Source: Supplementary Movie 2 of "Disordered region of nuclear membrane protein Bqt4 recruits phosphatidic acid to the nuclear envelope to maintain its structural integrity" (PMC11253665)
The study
The authors ask what Bqt4, a protein of the inner nuclear membrane in Schizosaccharomyces pombe, does for the nuclear envelope. They delete, mutate or overexpress parts of it and use growth tests, lipid-binding assays, and light and electron microscopy.

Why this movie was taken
It follows living cells while a Bqt4 fragment is overexpressed. The fragment, GFP-IDR-TM (green), is the disordered region plus the transmembrane domain (residues 364–432), driven by the nmt1 promoter. Green shows where the fragment is. Atb2-mCherry (magenta) is tagged tubulin and marks microtubules, including the mitotic spindle. Cells were grown overnight with 1 μM YAM2, which was washed out before filming so that the fragment is expressed. Single panel, both colours merged; no control cells are shown alongside. The clock reads h:min:s, from 00:00:00 to 07:20:00; the frame interval is not stated for this movie. Scale bar 5 μm.

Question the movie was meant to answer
As the fragment is expressed, what happens to the green-labelled nuclear membrane and to the microtubules, in interphase and when cells divide?

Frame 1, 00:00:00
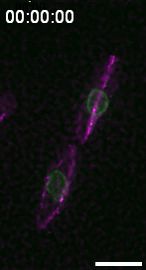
These are two fission yeast cells, each with a single nucleus, and both are in interphase. *S. pombe* normally keeps its nuclear envelope intact through mitosis: the spindle forms inside the nucleus, and the envelope must gain area as the spindle stretches and divides it. In interphase, cytoplasmic microtubule bundles run along the cell and, as known from other work, push against the tips to centre the nucleus. Both cells have this array now. In the lower cell the Atb2 bundles flank the nucleus. In the upper one a bright bundle crosses it in projection but continues toward both cell ends, so it is cytoplasmic rather than a spindle. The cells lie end to end and are probably sisters.

The fragment keeps Bqt4's membrane anchor and disordered stretch but lacks the rest of the protein. Its overexpression tests whether this part alone can alter the envelope. GFP-IDR-TM already marks a thin, faint rim around each nucleus, so some has been made and has reached the nuclear membrane, probably as nmt1 escapes repression after YAM2 washout. The nuclei are smooth, round to oval and about 2–3 μm across, with no obvious excess membrane. This is the baseline for later changes.

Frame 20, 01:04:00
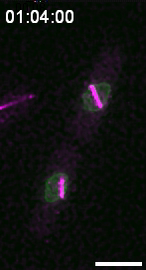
Both cells have entered mitosis, nearly in step, which supports their being sisters. At 48 minutes the cytoplasmic Atb2 bundles persisted, though they were weakening. By 00:56 they had gone, leaving diffuse tubulin; the upper nucleus held a spindle of about 2.4 µm and the lower one only a short bar of about 1.2 µm. Both spindles are now about 2.5–3 µm. In fission yeast, mitotic kinase activity shifts microtubule assembly from the cytoplasm to the duplicated spindle pole bodies. These short, bright spindles still fit inside their nuclei, so they are probably pre-anaphase; the upper one is tilted across the cell axis, which is common early on.

GFP-IDR-TM still outlines a continuous envelope around each spindle, as expected for closed mitosis. The upper nucleus became lobed, with a fold-like line, by 32–40 minutes, before its spindle formed, and both nuclei are now angular. The fragment may be altering the membrane, but microtubule forces could also bend it. The labelled envelope carries about 1.7 times its starting signal, so the fragment is accumulating, yet no large membrane excess is evident.

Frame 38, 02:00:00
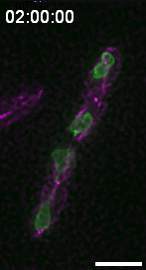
Both cells have completed closed nuclear division, so the fragment at this level blocks neither spindle elongation nor nuclear separation. The upper spindle reached about 10 µm by 01:20, with the lower roughly eight minutes behind. GFP-IDR-TM then traced two round daughter nuclei joined by a thin membrane bridge. By 01:28–01:36 Atb2 also gathered at mid-cell, consistent with the post-anaphase array. At 01:36 the lower bridge bent into an S: the path between the nuclei grew from about 9 to 11 µm while the nuclei, already near the cell ends, barely moved apart. A thin Atb2 line still followed the bend, so a spindle too long for its cell probably buckled the bridge. It was straight again at 01:44, as the spindle was lost.

By 01:52 interphase-like bundles had returned and the daughter nuclei had moved back from the cell ends, probably recentred by microtubules. The upper pair now appears separate. The lower pair is still drawn into points facing each other along a faint strand, so its bridge may be resolving late; without controls, a delay is uncertain.

After spindle loss, the upper daughters became lobed, with brighter, uneven rims and internal lines. Fragment accumulation deforming or expanding the envelope now looks more likely, although microtubules could contribute.

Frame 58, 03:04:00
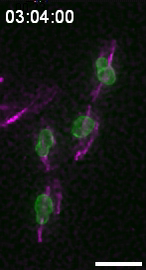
All four daughter nuclei are now in interphase, and their envelopes stay flexible and lobed instead of settling into spheres. The lower pair lost its membrane bridge by 02:08, so its late resolution was brief rather than a lasting failure of nuclear separation. Each nucleus gained its own Atb2 bundles, consistent with completed cytokinesis. The lower pair also slipped alongside the upper pair by 02:32, showing that the two original sisters no longer hold end to end.

GFP-IDR-TM traces waists, small round lobes and internal lines that shift within minutes. The topmost nucleus, for example, was bent at 02:32, compact at 02:56 and bilobed by 03:04. Such lability suggests more envelope than a sphere of that volume needs, probably with microtubules pressing on it; at 02:56 a bundle lay along an indentation. Lobing persists without a spindle, so mitosis alone does not explain it. The fragment keeps accumulating: the total envelope signal is up by about a quarter since 02:00 and about 3.5-fold since the start, although the topmost rim has not brightened. Shape alone still cannot separate added membrane from a softer envelope.

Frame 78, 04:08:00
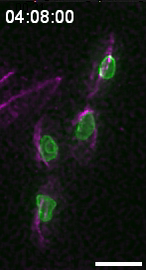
All four daughter nuclei remain in interphase, and their envelopes keep changing shape while GFP-IDR-TM accumulates. The topmost nucleus lost its bilobed form and is now a compact oval with the brightest rim. The lowest became angular, almost triangular. These reversals favour a pliable envelope over permanently fixed lobes. Total envelope signal has risen by another fifth since 03:04, continuing the earlier increase, and the rims now look sharper.

In the upper nucleus of the lower pair, a closed GFP ring about 1 µm across appears inside the outline at 04:08, absent eight minutes earlier. It could be an infolding, an intranuclear membrane or an overlapping lobe in projection.

Short Atb2 bars crossed some nuclei, as at 03:12 and 03:44, but cytoplasmic bundles persisted and no elongation followed, so they were probably not productive spindles. By contrast, the neighbour without detectable GFP formed a compact, spindle-like bar at 03:44 that lengthened by 04:00. It is no matched control, so the labelled cells' continued interphase does not establish a delay.

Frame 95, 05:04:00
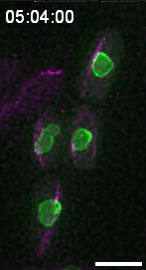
The envelopes now carry smaller membrane structures on or inside the main nucleus, and all four cells remain in interphase. In the upper nucleus of the lower pair, a lobe slightly over 1 µm across emerges by 04:16 and stays attached through 05:04 while its position around the nucleus shifts. The closed ring I noted at 04:08 was therefore probably this lobe seen in projection. Its persistence suggests a narrow-necked bleb, more stable than the earlier bends; whether it contains chromatin is unknown.

The neighbouring nucleus of the upper pair shows bright GFP-IDR-TM spots and ring-like lines within its outline at 04:24 and 04:40–04:48. These could be infoldings or intranuclear membrane, but overlapping surface folds remain possible. The lowest nucleus elongates, broadens, then gains a small bright lobe where an Atb2 bundle meets it, so microtubules may help shape surplus membrane.

Total envelope signal climbs by nearly another third. A faint GFP haze also now fills and outlines the cell bodies, first in the topmost cell and then in its sister, as if some fragment no longer finds room in the nuclear membrane and spreads, probably through the ER. No spindle elongates.

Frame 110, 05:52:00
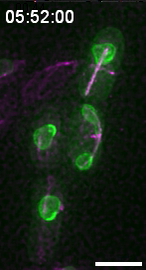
The upper pair of sisters has re-entered mitosis about four hours after the last, and spindle growth now outpaces orderly nuclear division in one of them. The topmost cell lost its cytoplasmic Atb2 bundles by 05:12, its sister by 05:20. In the sister, a short bar became a roughly 4 µm spindle by 05:36. By 05:52 it has two nuclei of similar projected size on a bowed bridge, with Atb2 along the bow and gathered at mid-cell.

The topmost cell held a compact, irregular tubulin mass from 05:12 to 05:36, longer than its sister took to elongate, so spindle assembly itself seems disturbed. It then formed a straight spindle, now a little over 5 µm long. Nearly all its labelled envelope stays at one end, with no daughter nucleus at the other. A thin GFP-IDR-TM line follows the projecting spindle at 05:44–05:52, so the spindle is probably drawing out a membrane tube; a local rupture is possible, and chromosome segregation is unseen. The haze of fragment in the cytoplasm continues to rise.

The other pair stays in interphase. Its upper nucleus lost its bleb by 05:20, after about an hour, and has a new bright lobe at 05:52.

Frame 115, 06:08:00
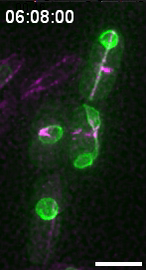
The topmost cell carries on into late mitosis without forming two comparable nuclei. Its spindle lengthens from about 5 to 7.5 µm while one compact, bright nuclear compartment moves toward one cell tip. The other pole gains no visible daughter nucleus. GFP-IDR-TM still follows the spindle all the way to that pole, whereas the brighter mid-cell Atb2 lacks GFP, arguing against bleed-through. This favours a thin membrane tube drawn out by the spindle over naked microtubules through a pierced envelope, although a local rupture is still possible. In other fission yeast mutants, a single tube of this kind forms where a spindle end lacks a spindle pole body or is poorly anchored to it (PMC1993828), so a loose pole is one candidate here. Most chromatin may remain at one end, but it is unlabelled. The mid-cell Atb2, probably a post-anaphase array, suggests that mitotic exit is proceeding anyway.

Its sister keeps two nuclei on a membrane bridge, which is straight at 06:00 and bent again at 06:08, with Atb2 still along it.

In the other pair, the upper nucleus holds a short Atb2 bar at 06:00 that becomes a broad, forked mass at one edge by 06:08, probably mitotic entry with a disorganised spindle. The lowest cell keeps cytoplasmic bundles, and its nucleus rounds up.

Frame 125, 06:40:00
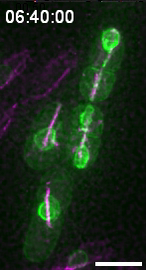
Spindle growth without matching division of the envelope has now appeared in the second sister pair. In the pair's upper cell, the forked Atb2 mass resolves into a bar of about 2.5 µm by 06:16, stays that length at 06:24, then drives one end out of the nucleus. It reaches about 5 µm by 06:40 while the main GFP-IDR-TM-labelled body stays at the other end, with a thin GFP line along the projecting arm. The lowest nucleus shows concentric GFP rings at 06:16–06:24, probably infolded or intranuclear membrane. It forms a spindle by 06:32, which projects from both sides of a still-round envelope eight minutes later, when one half of that envelope is clearly fainter than the other. Spindle poles may be drawing out narrow or fragment-poor membrane instead of stretching the whole labelled nucleus; piercing remains possible.

In the topmost cell, GFP outlines a probable septum by 06:32–06:40, leaving one half without a comparable nucleus, so cytokinesis appears to proceed despite failed nuclear partitioning. Its sister is probably septating too, and its bridge is straight and still Atb2-lined.

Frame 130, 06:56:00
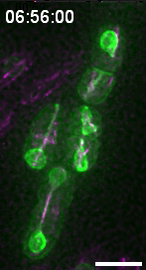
The lowest cell partitions its nucleus into two, though by an uneven route. At 06:48 its labelled envelope stretches into an ellipse while one spindle arm projects well beyond it in a faint GFP-IDR-TM sheath. By 06:56 two round nuclei, their centres about 8 µm apart, share a thin, Atb2-lined bridge. That favours spindle poles ensheathed in fragment-poor membrane over lasting piercing. One daughter keeps the brighter rim and internal membrane, and the other has only about 60% of its mean signal, so fragment-rich membrane is probably inherited unequally.

In the upper cell of that pair, the spindle lengthens to about 6.5 µm while one compact nucleus moves toward a cell end. GFP follows the spindle to a bright spot at the other pole, and Atb2 gathers at mid-cell, repeating the topmost cell's failure.

In that topmost cell, the membrane tube breaks near the septum, possibly severed by it, and its stub retracts. The other half retains Atb2 bundles and GFP strands but no recognisable nucleus. Its sister's bridge also separates, leaving two distorted nuclei.

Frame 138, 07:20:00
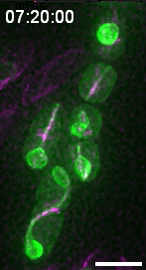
The lowest cell's spindle keeps growing after its nuclei have reached the cell ends, so the bridge buckles. It lengthens from about 5 to 7.5 µm and bends into an S, while the nuclear centres move from 8.0 to 8.6 µm apart by 07:04 and hardly further. Atb2 still lines the bend, which fits compression of an elongating spindle. The same S-shaped, Atb2-lined bridge formed in the first division at 01:36 and later resolved, so neither the bend nor a bridge lasting 24 minutes shows that this division has failed. The brightness difference between its daughters persists.

In its sister, one compact nucleus stays in one half. A GFP-IDR-TM tube still runs from it to the opposite pole, but Atb2 has faded on the nuclear side and now lines mainly mid-cell and the far half. The cell outline pinches at mid-cell, so this tube may be cut next, as the topmost cell's was.

That earlier division has now produced a separate, rounded cell with an Atb2 bundle and GFP strand but no recognisable nucleus. The nucleus-containing half has a rounder, intensely labelled nucleus. Cytokinesis therefore continues despite failed nuclear partitioning, probably leaving one cell anucleate, although DNA is unlabelled. The neighbouring septated pair keeps two misshapen nuclei, one still bearing a membrane stalk.

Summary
Fission yeast builds its spindle inside an intact nucleus, so spindle elongation must be matched by envelope expansion and by separation of the nuclear contents. At 00:00 GFP-IDR-TM only faintly marked smooth, round-to-oval nuclei. Both cells then divided their nuclei between about 00:56 and 02:08, through long spindles and thin membrane bridges that bowed briefly, although one nucleus had already folded by 32–40 minutes. The four daughters spent interphase (about 02:00 to 05:00) with envelopes that lobed, bent and blebbed reversibly. Envelope signal rose throughout, about 3.5-fold by 03:04 and fivefold by 05:04. Cytoplasmic microtubule bundles persisted.

The second mitoses, from 05:12, were abnormal to different degrees. In two cells a short or irregular spindle lasted about 32 minutes before elongating, against 16–24 minutes in the other divisions; one compact nucleus then stayed at one end, with only a GFP-lined tube reaching the other pole. A third cell made two nuclei that became misshapen. The fourth began unevenly but formed two nuclei, and its S-bent bridge at 07:20 resembles the one in the first division. One division left a separate cell without a recognisable nucleus.

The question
The movie answers this partly. As the fragment accumulates, the nuclear membrane becomes lobed and labile (03:04), then carries blebs and internal lines (04:08–05:04), and GFP also appears in the cytoplasm and at the cell periphery (from about 04:16–05:04). Interphase microtubules still form, and spindles still elongate, so the most evident failure is in coupling spindle growth to nuclear partitioning (05:44–07:20), preceded in the failing cells by disturbed spindle assembly. The near-normal first mitosis, at low signal, makes a dose effect plausible. Without control cells it cannot exclude phototoxicity or show delays. Shape alone cannot separate added membrane from a softer envelope, and unlabelled DNA leaves chromosome segregation unknown here.

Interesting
Spindle poles draw out thin membrane tubes while the nucleus stays compact (05:44–07:20). Poles or kinetochores may have lost their hold on chromatin. The paper's companion movie supports this: Cnp1-marked centromeres detach and scatter, and in one cell all visible Cnp1 stays in the compact body while an empty GFP tube is pulled out and breaks. A spindle end poorly anchored to its pole body gives the same single tube in other mutants (PMC1993828). I am confident of the tubes and moderately sure that centromeres stay behind. Labelling poles and kinetochores together with tubulin would separate the two, and a soluble nuclear reporter would reveal rupture.

Septation goes ahead despite failed partitioning, leaving a compartment that keeps an Atb2 bundle and a GFP strand (06:40–07:20). Fission yeast that fail to segregate chromosomes are known to escape the spindle checkpoint and septate (PMC2953530), so mitotic exit may only be delayed here. I am confident about septation, less so that the cell is anucleate. DNA staining, with checkpoint and septation-network reporters, would test this.

The lowest cell's daughters differ nearly twofold in mean GFP signal (06:56), still visibly at 07:20, so fragment-rich membrane may be inherited unequally, perhaps because it is gathered in folds that stay with one pole. Several dividing cells in the companion movie also have one bright and one dim daughter. Focus or nuclear size could contribute, and my confidence is moderate. Quantitative z-stacks and photobleaching across the bridge, alongside another inner-membrane marker, would test it.

